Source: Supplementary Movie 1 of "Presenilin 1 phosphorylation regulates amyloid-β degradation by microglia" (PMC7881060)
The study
The authors compare microglia, the resident immune cells of the brain, from wild-type mice and from knock-in mice whose presenilin 1 cannot be phosphorylated at serine 367 (S367A, labelled Psen1 KI/KI), and test what this change does to the cells.

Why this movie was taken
It is part of the test of microglial behaviour in the living brain. Adult anaesthetised male mice carry CX3CR1-EGFP, which makes microglia green. The cortex was imaged by two-photon microscopy through a glass-covered cranial window. A 473 nm laser made a small lesion (spot about 10 µm wide, 65 to 85 µm below the cortex surface; the paper gives both depths). Left panel: WT; right panel: Psen1 KI/KI. Each is a boxed 3D view of image stacks (1 µm steps, up to 40 µm above and below the lesion, 0.61 volumes per min). The printed clock runs from 0 to 38 min. Scale bar 30 µm. The lesion is not marked in the frames supplied; many video frames are repeats.

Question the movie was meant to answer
What do microglia do after a small laser lesion, and does it differ between the two genotypes?

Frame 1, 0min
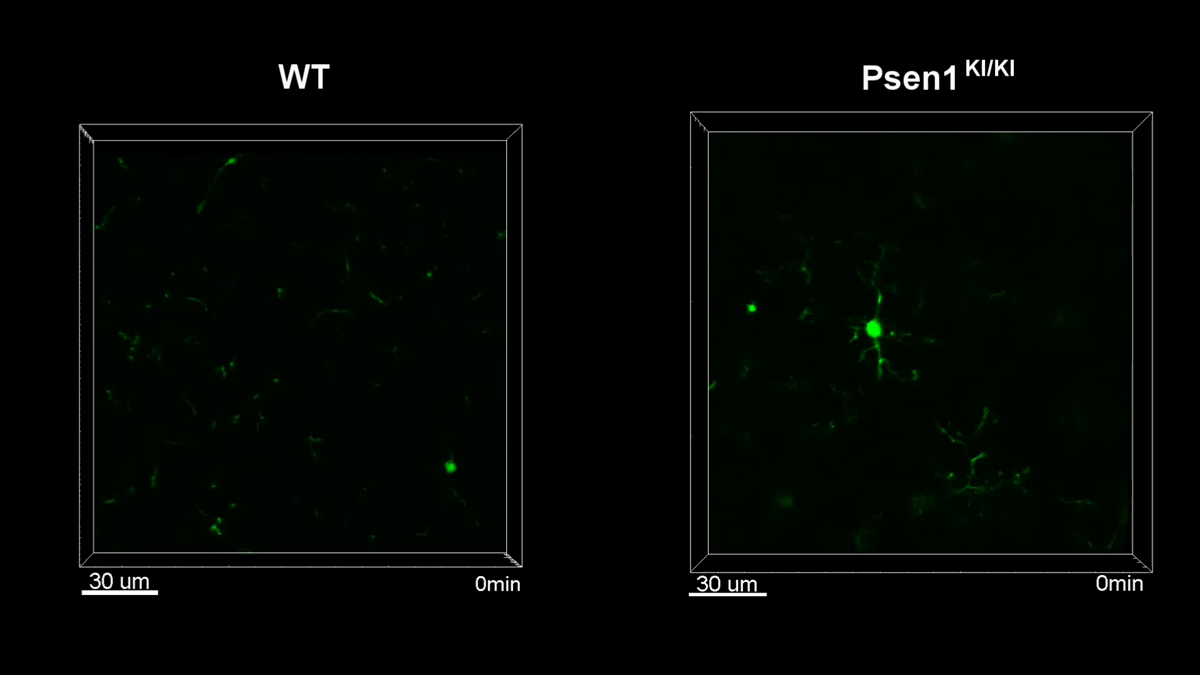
Microglia hold the cortex as a mosaic of small cell bodies, each sending branched processes into its own territory. In other live-imaging work these processes continually extend and retract, sampling the tissue while the soma stays put. Damaged cells leak ATP and related nucleotides, and nearby microglia sense the gradient largely through the P2Y12 receptor, which they need to converge rapidly on a laser injury [PMC7769883]. They then rebuild actin at the process tips and grow toward the source, walling off damage within tens of minutes, usually without moving the soma. The laser lesion tests this response, and the comparison asks whether losing presenilin 1 phosphorylation at S367 alters it.

At 0 min both tissues look unresponsive: EGFP-filled processes point in many directions and converge on no common site. In the knock-in, one microglia shows a compact soma with branching processes, and part of another arbor lies nearby, so these cells are ramified rather than rounded up. In WT, EGFP appears mostly as scattered short process segments, with one compact body that is probably a soma. The view is probably a thin slab of the tissue, so most of each WT arbor would lie at other depths. That contrast more likely reflects the depth on show than genotype, so each panel is best judged against its own start.

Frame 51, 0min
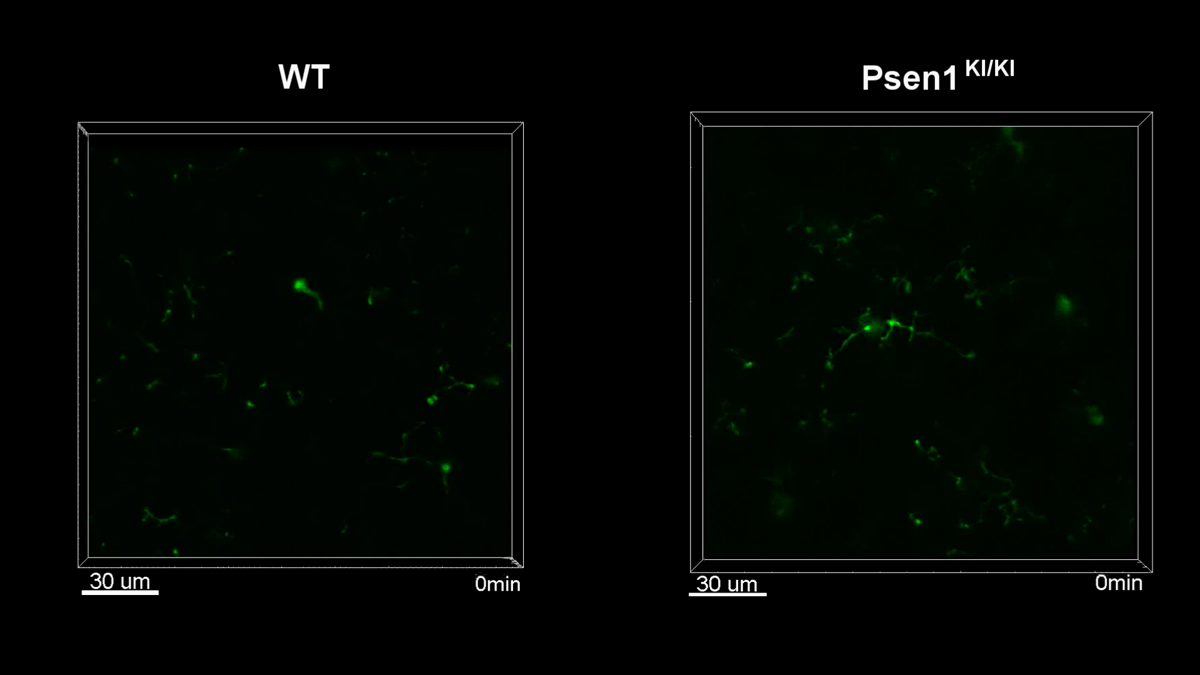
The microglia have probably not moved at all here: the clock stays at 0 min while the view appears to step through depth in the same tissue, so what changes is which part of each cell is shown. In the knock-in, the central soma keeps its place and then fades as one set of branches gives way to another reaching sideways. Real remodelling would have to replace most of an arbor within one time point. The cell therefore sends branches out at several depths, a roughly radial arbor suited to sampling a volume of cortex.

In WT, the compact body near the edge now has branches attached, supporting its identity as a soma. A second probable soma with a thick process comes into view near the centre. The sparse WT segments therefore mainly reflect a thin depth slice of ramified cells. Both genotypes have ramified microglia, and no convergence on a lesion can be judged yet.

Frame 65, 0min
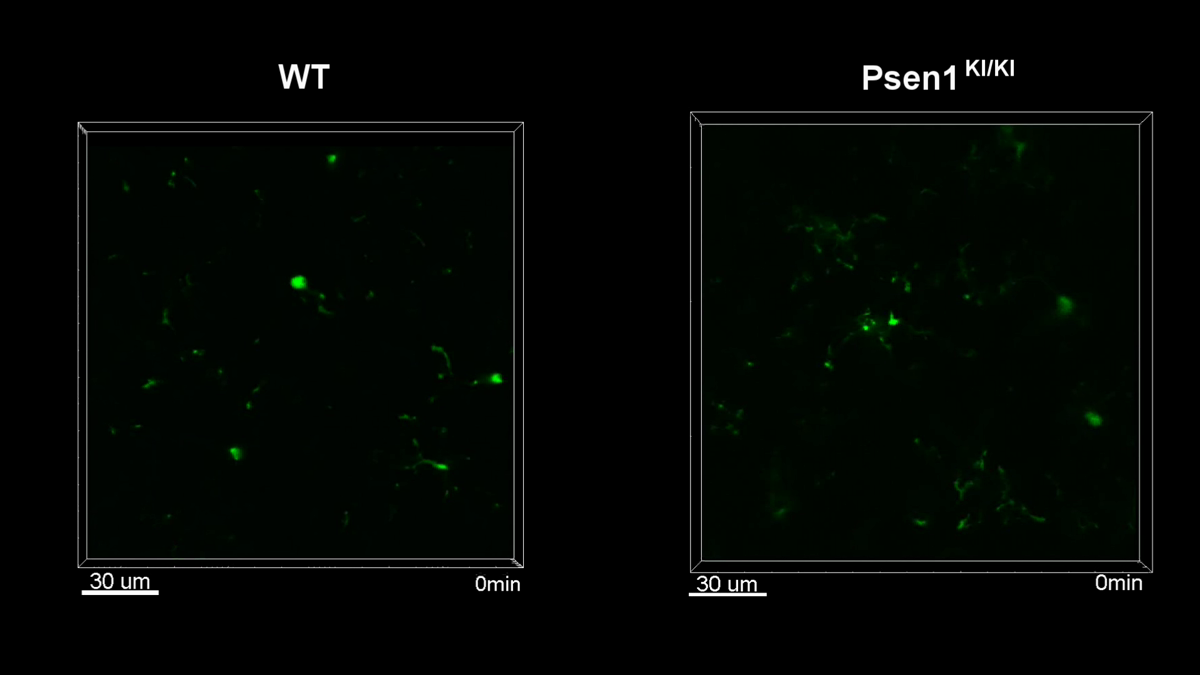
Microglia are still shown at rest, with the clock at 0 min: the view keeps moving through depth, now reaching more cell bodies, particularly in WT. There, the central cell's thick process drops out as its round soma, roughly 6 µm across, brightens. This is a soma cut through its body, not a cell retracting its process and rounding up. Another probable soma sharpens at the tissue edge beside a thin process, with two more compact bodies elsewhere. They lie tens of micrometres apart, consistent with the mosaic of separate territories. The branched compact body lower near that edge gives way to a process segment, as expected when the section leaves a cell body and passes into its arbor.

In the knock-in, the central cell's long side branches shrink to short pieces and two bright spots, probably thick branches crossing this depth, while a neighbouring arbor becomes more continuous. Neither genotype shows processes converging on a lesion.

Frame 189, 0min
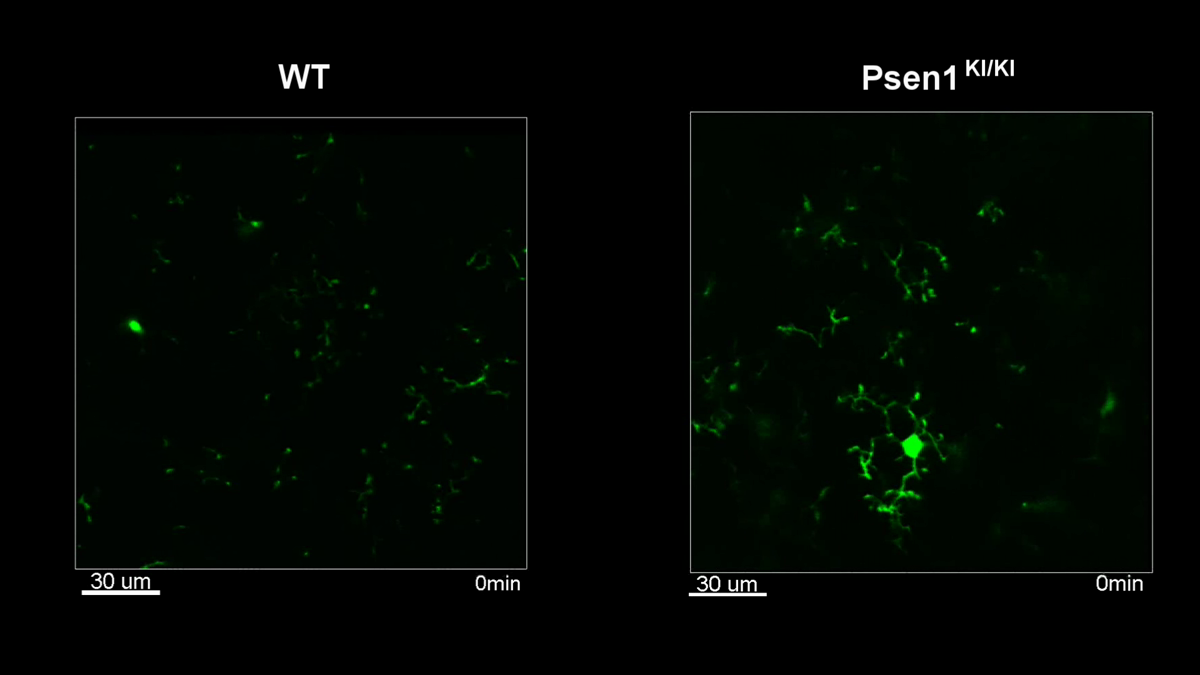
Resting microglia fill the cortex at every depth sampled. The clock is still at 0 min, so the cells that appear and vanish mark depth, not movement. In the knock-in, one soma brightens, gives way to a spray of its own branches and fades. A second cell then enters about 90 µm away: first branches and a faint body, then a bright angular soma about 9 µm wide. Several thick processes leave it and split into fine twigs over roughly 60 µm, the ramified form of surveillant microglia. Serine 367 phosphorylation is therefore not required for this cell to build a branched arbor.

In WT, the two compact bodies I left unidentified brighten into somata, then give way to branches. Two further somata appear near the opposite edge, and one fades to a small remnant. Fine process pieces near the WT centre are probably cross-sections of arbors; without elapsed time they are not evidence of convergence on the lesion.

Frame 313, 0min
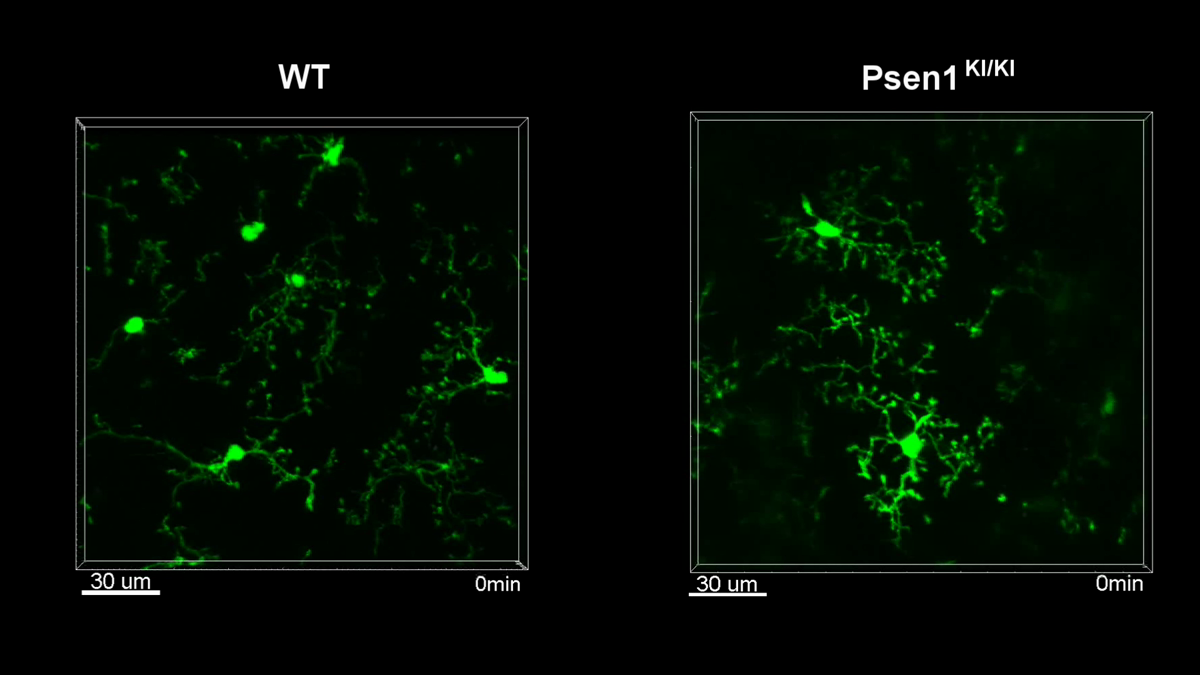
The microglia are still at their starting state. Separate depths are now being combined into one volume at 0 min, so branches are added to existing arbors without cells growing. Somata and branches already in view hold their places while others join them, and almost nothing is lost.

In WT, the fine pieces near the centre link up around a newly included soma, supporting my reading of them as cut arbor branches. Six somata are now visible, several with long, finely divided processes. The two-lobed body nearby shows few branches, perhaps because its arbor lies mostly outside the depths added so far.

In the knock-in, the elongated soma that faded earlier returns with a bushy arbor, about 90 µm from the angular one, as its depth is added back. More branches lie between them. The lower soma count is not evidence of fewer cells, since the volume sampled may differ. Many tips in both genotypes end in small swellings, but they point in varied directions, with no clear convergence on a lesion.

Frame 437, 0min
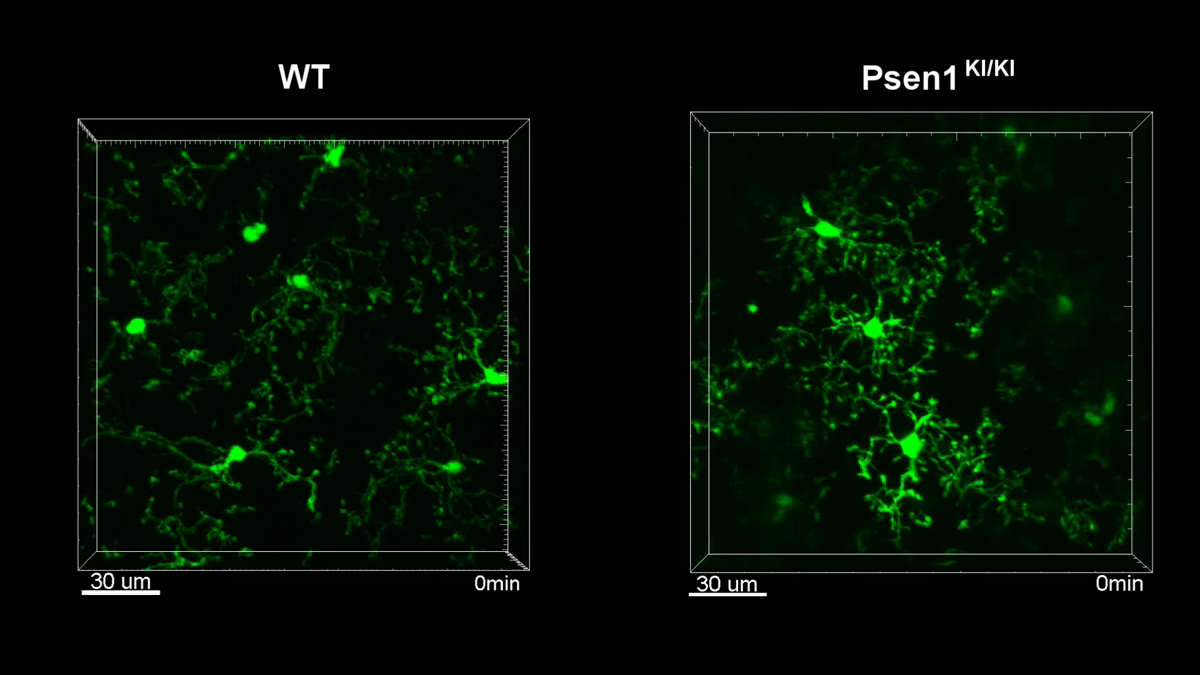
The microglia have still not had time to respond: the clock remains at 0 min, and the volume is filling with more depths. In the knock-in, the branches between the two somata belong to the soma shown alone at the very start, which now rejoins the volume. Its branches gather first, then the bright soma appears among them, roughly 45 µm from each neighbour. Processes radiate from it to the edges of the adjoining arbors, as expected of a cell holding its own territory, though overlap in this view can hide separation in depth. Fainter, blurred bodies nearby are probably other somata, again warning against counting cells by genotype.

In WT, an arbor that lacked a body regains the soma seen at the start, the seventh in view. The two-lobed body still has almost no branches. It sits close to the far end of the sampled depths, so much of its arbor may lie beyond the volume. It could also be a less ramified microglia or a perivascular macrophage, most of which express CX3CR1-GFP too [PMC9712536]. Neither tissue shows convergence on a lesion, leaving ramified arbors as the baseline.

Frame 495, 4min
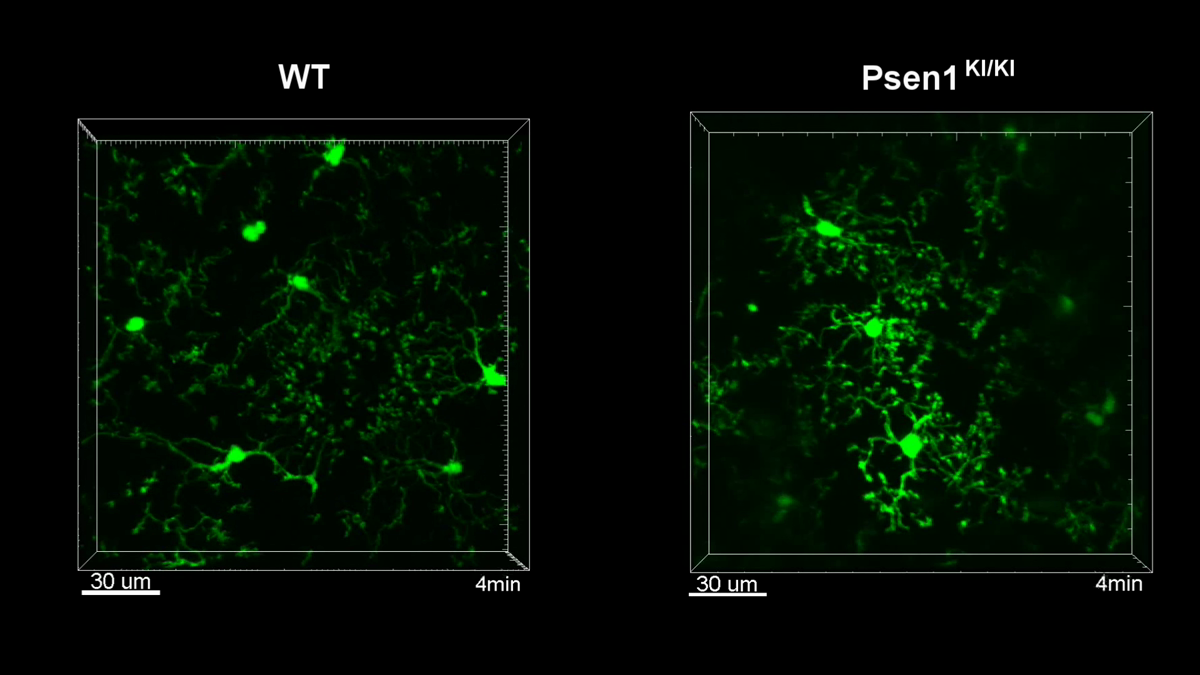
Within 4 minutes, WT microglia turn from surveillance to a directed response. Process tips from several surrounding cells advance into the sparse region between their somata, forming a loose ring of small swollen ends around a gap roughly 25 µm across. The advance is clear from about 2 minutes and strongest by 4. The lesion is unmarked, but convergence from different sides makes this gap its likely site. The somata stay put, so the cells respond by redeploying their arbors. One cell's long process loses its drooping end and gains a branch pointing toward the gap, while a neighbour's branches facing away thin out. Nucleotides sensed through P2Y12 probably drive this actin growth, although neither is shown. The nearly unbranched two-lobed body does not visibly join in.

In the knock-in, somata also hold still while branches rearrange. The middle cell loses reach on its far side, and tips gather more densely beside it and the lower cell. This may be early convergence on the nearby gap, but the front is less clear than in WT, and cell positions differ, so I would not yet call it a genotype effect.

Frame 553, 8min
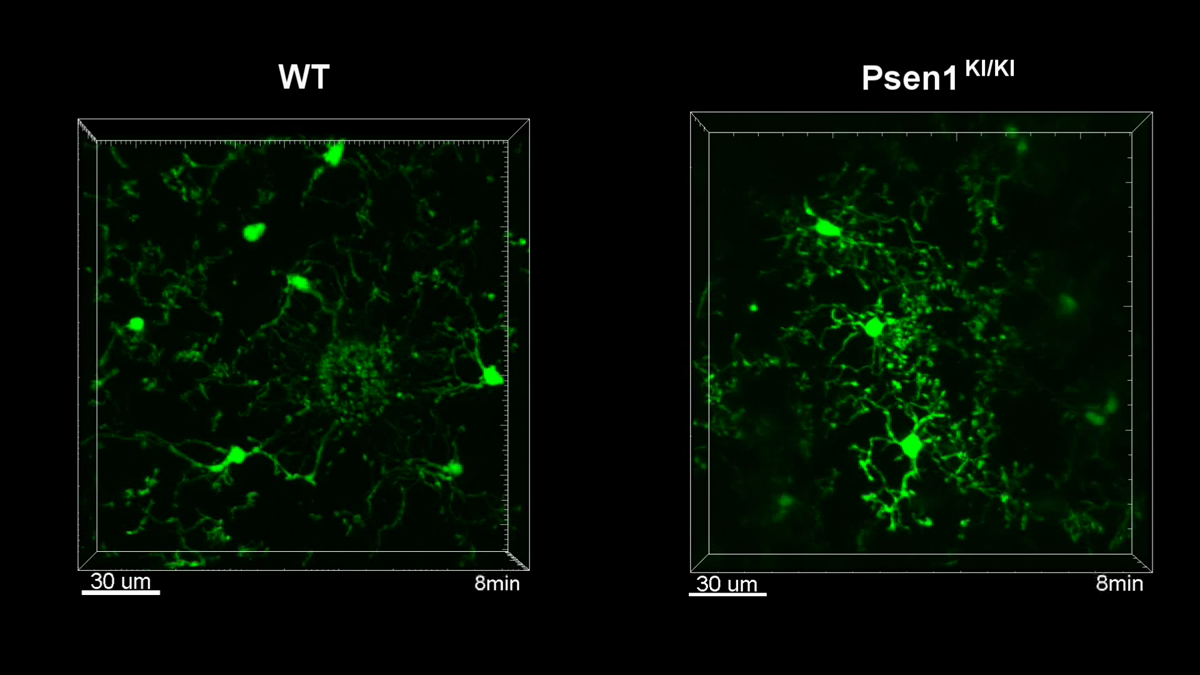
WT microglia now close in on the probable lesion, turning the loose ring of tips into a compact, roughly spherical shell. The crowd of tips shrinks to about 45 µm across by 6 minutes and 30 µm by 8, so the front advances several micrometres per minute. It centres on the earlier gap, strengthening that gap as the injury site. Somata stay put: one neighbour's process now runs straight into the shell, and the space behind the front empties as swollen tips move inward. This probably reflects sustained actin-driven extension up a nucleotide gradient, with tips from several cells jointly enclosing the damaged tissue. The nearly unbranched two-lobed body still stays out.

In the knock-in, arbors also remodel around fixed somata. The lower cell's bush thins beside its soma, while tips line both sides of a dark space near the middle cell. This fits early convergence, but no compact shell has formed. The lag could reflect genotype, or lesion depth, strength or distance from these cells.

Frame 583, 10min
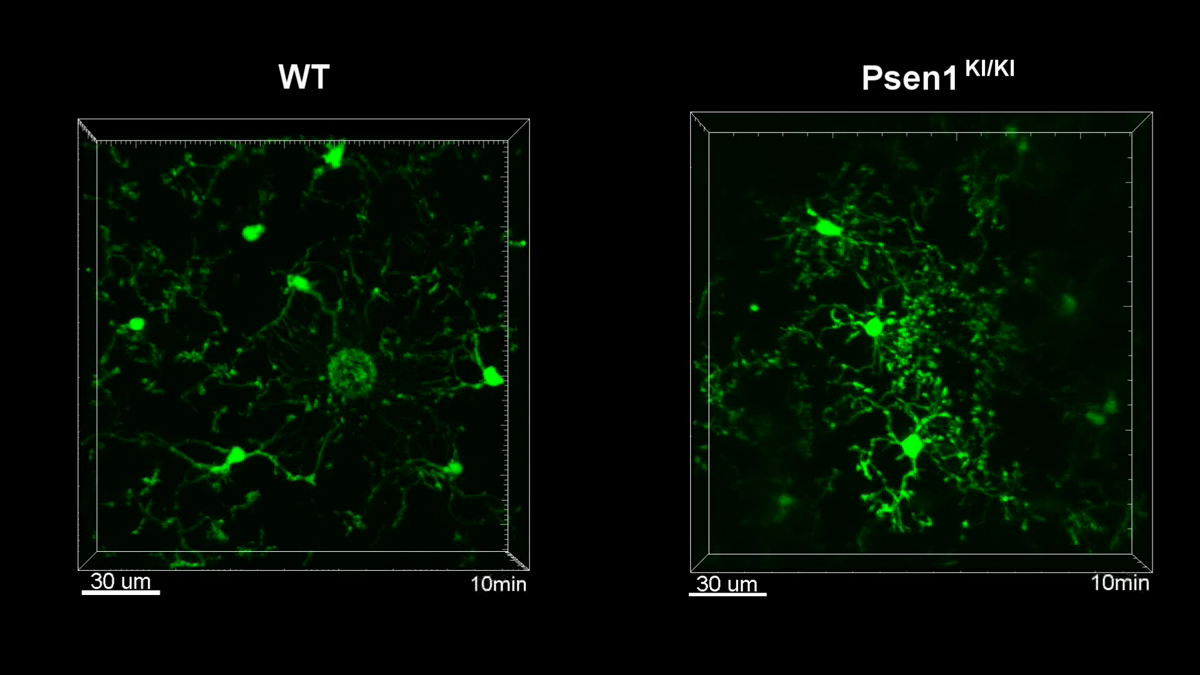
WT microglia are packing their process tips against the probable lesion. The shell contracts from about 30 to 18 µm across in a single volume step, about 2 minutes on the clock, so its front advances about 3 µm per minute. Its edge sharpens and brightens, probably because the same tips, with their EGFP-filled cytoplasm, are crowding onto a smaller surface. Thin, straight processes now span the cleared zone to the shell, and the nearest neighbour's thick branch still points into it. Fixed somata thus feed a shared barrier by extending their arms. A few tips lag outside, and the two-lobed body remains uninvolved.

In the knock-in, more swollen tips gather beside the middle cell and down toward the lower one, facing a second column of tips across the dark space, while the lower cell's outlying bush thins further. The crowded front beside the middle cell moves only about 2 µm toward that space in the same step. This strengthens the case for directed convergence without S367 phosphorylation. The front is still broad and elongated, so this response trails WT, but one lesion per genotype cannot show why.

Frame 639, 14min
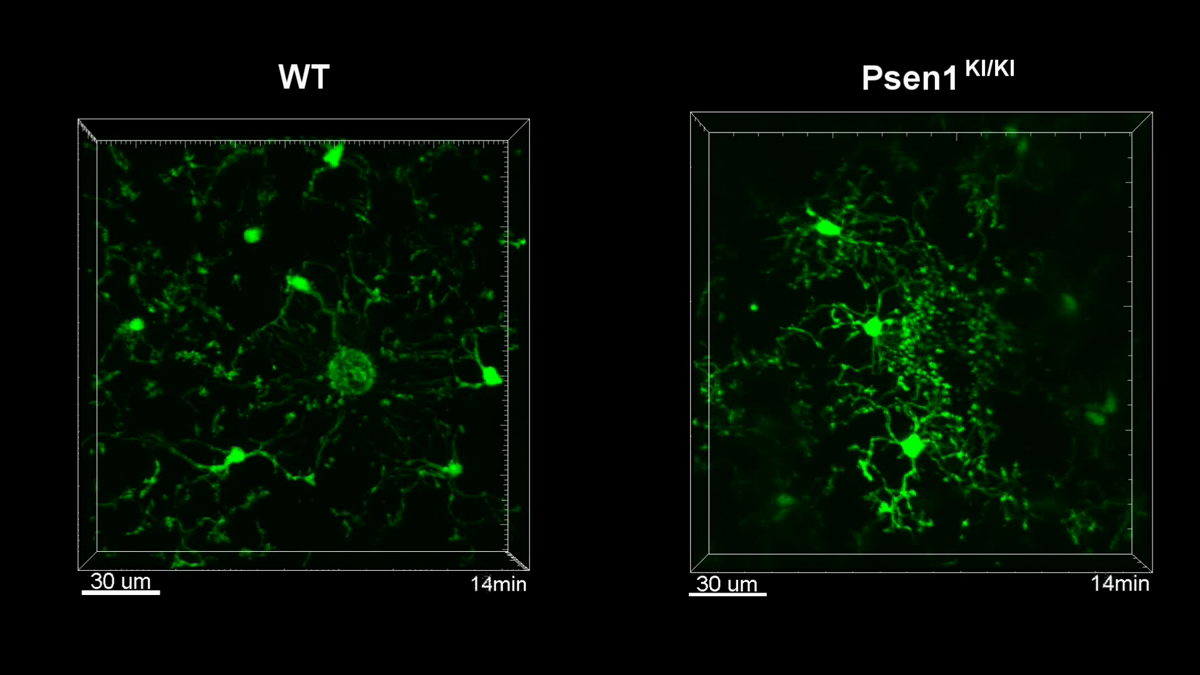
WT microglia have shifted from advancing to holding the barrier. Their shell stays about 18 µm across from 10 to 14 minutes, so the front that had been moving several micrometres per minute has stalled, probably because the tips have met the damaged core or one another. Its separate bright tips blend into a finer mesh, as if they are flattening or interweaving, though resolution cannot show contacts. The nearest cell's branch into the shell looks thicker and more continuous, which could mean cytoplasm is moving into an established arm. Other cells keep thin radial processes aimed at it, and the somata remain in place.

In the knock-in, swollen tips remain crowded beside the middle and lower cells, and the facing column gains scattered tips near the dark space. The lower cell's bush thins a little more. The tips still form a long, loose front without a closed shell, so the difference from WT persists, with lesion geometry still a possible cause.

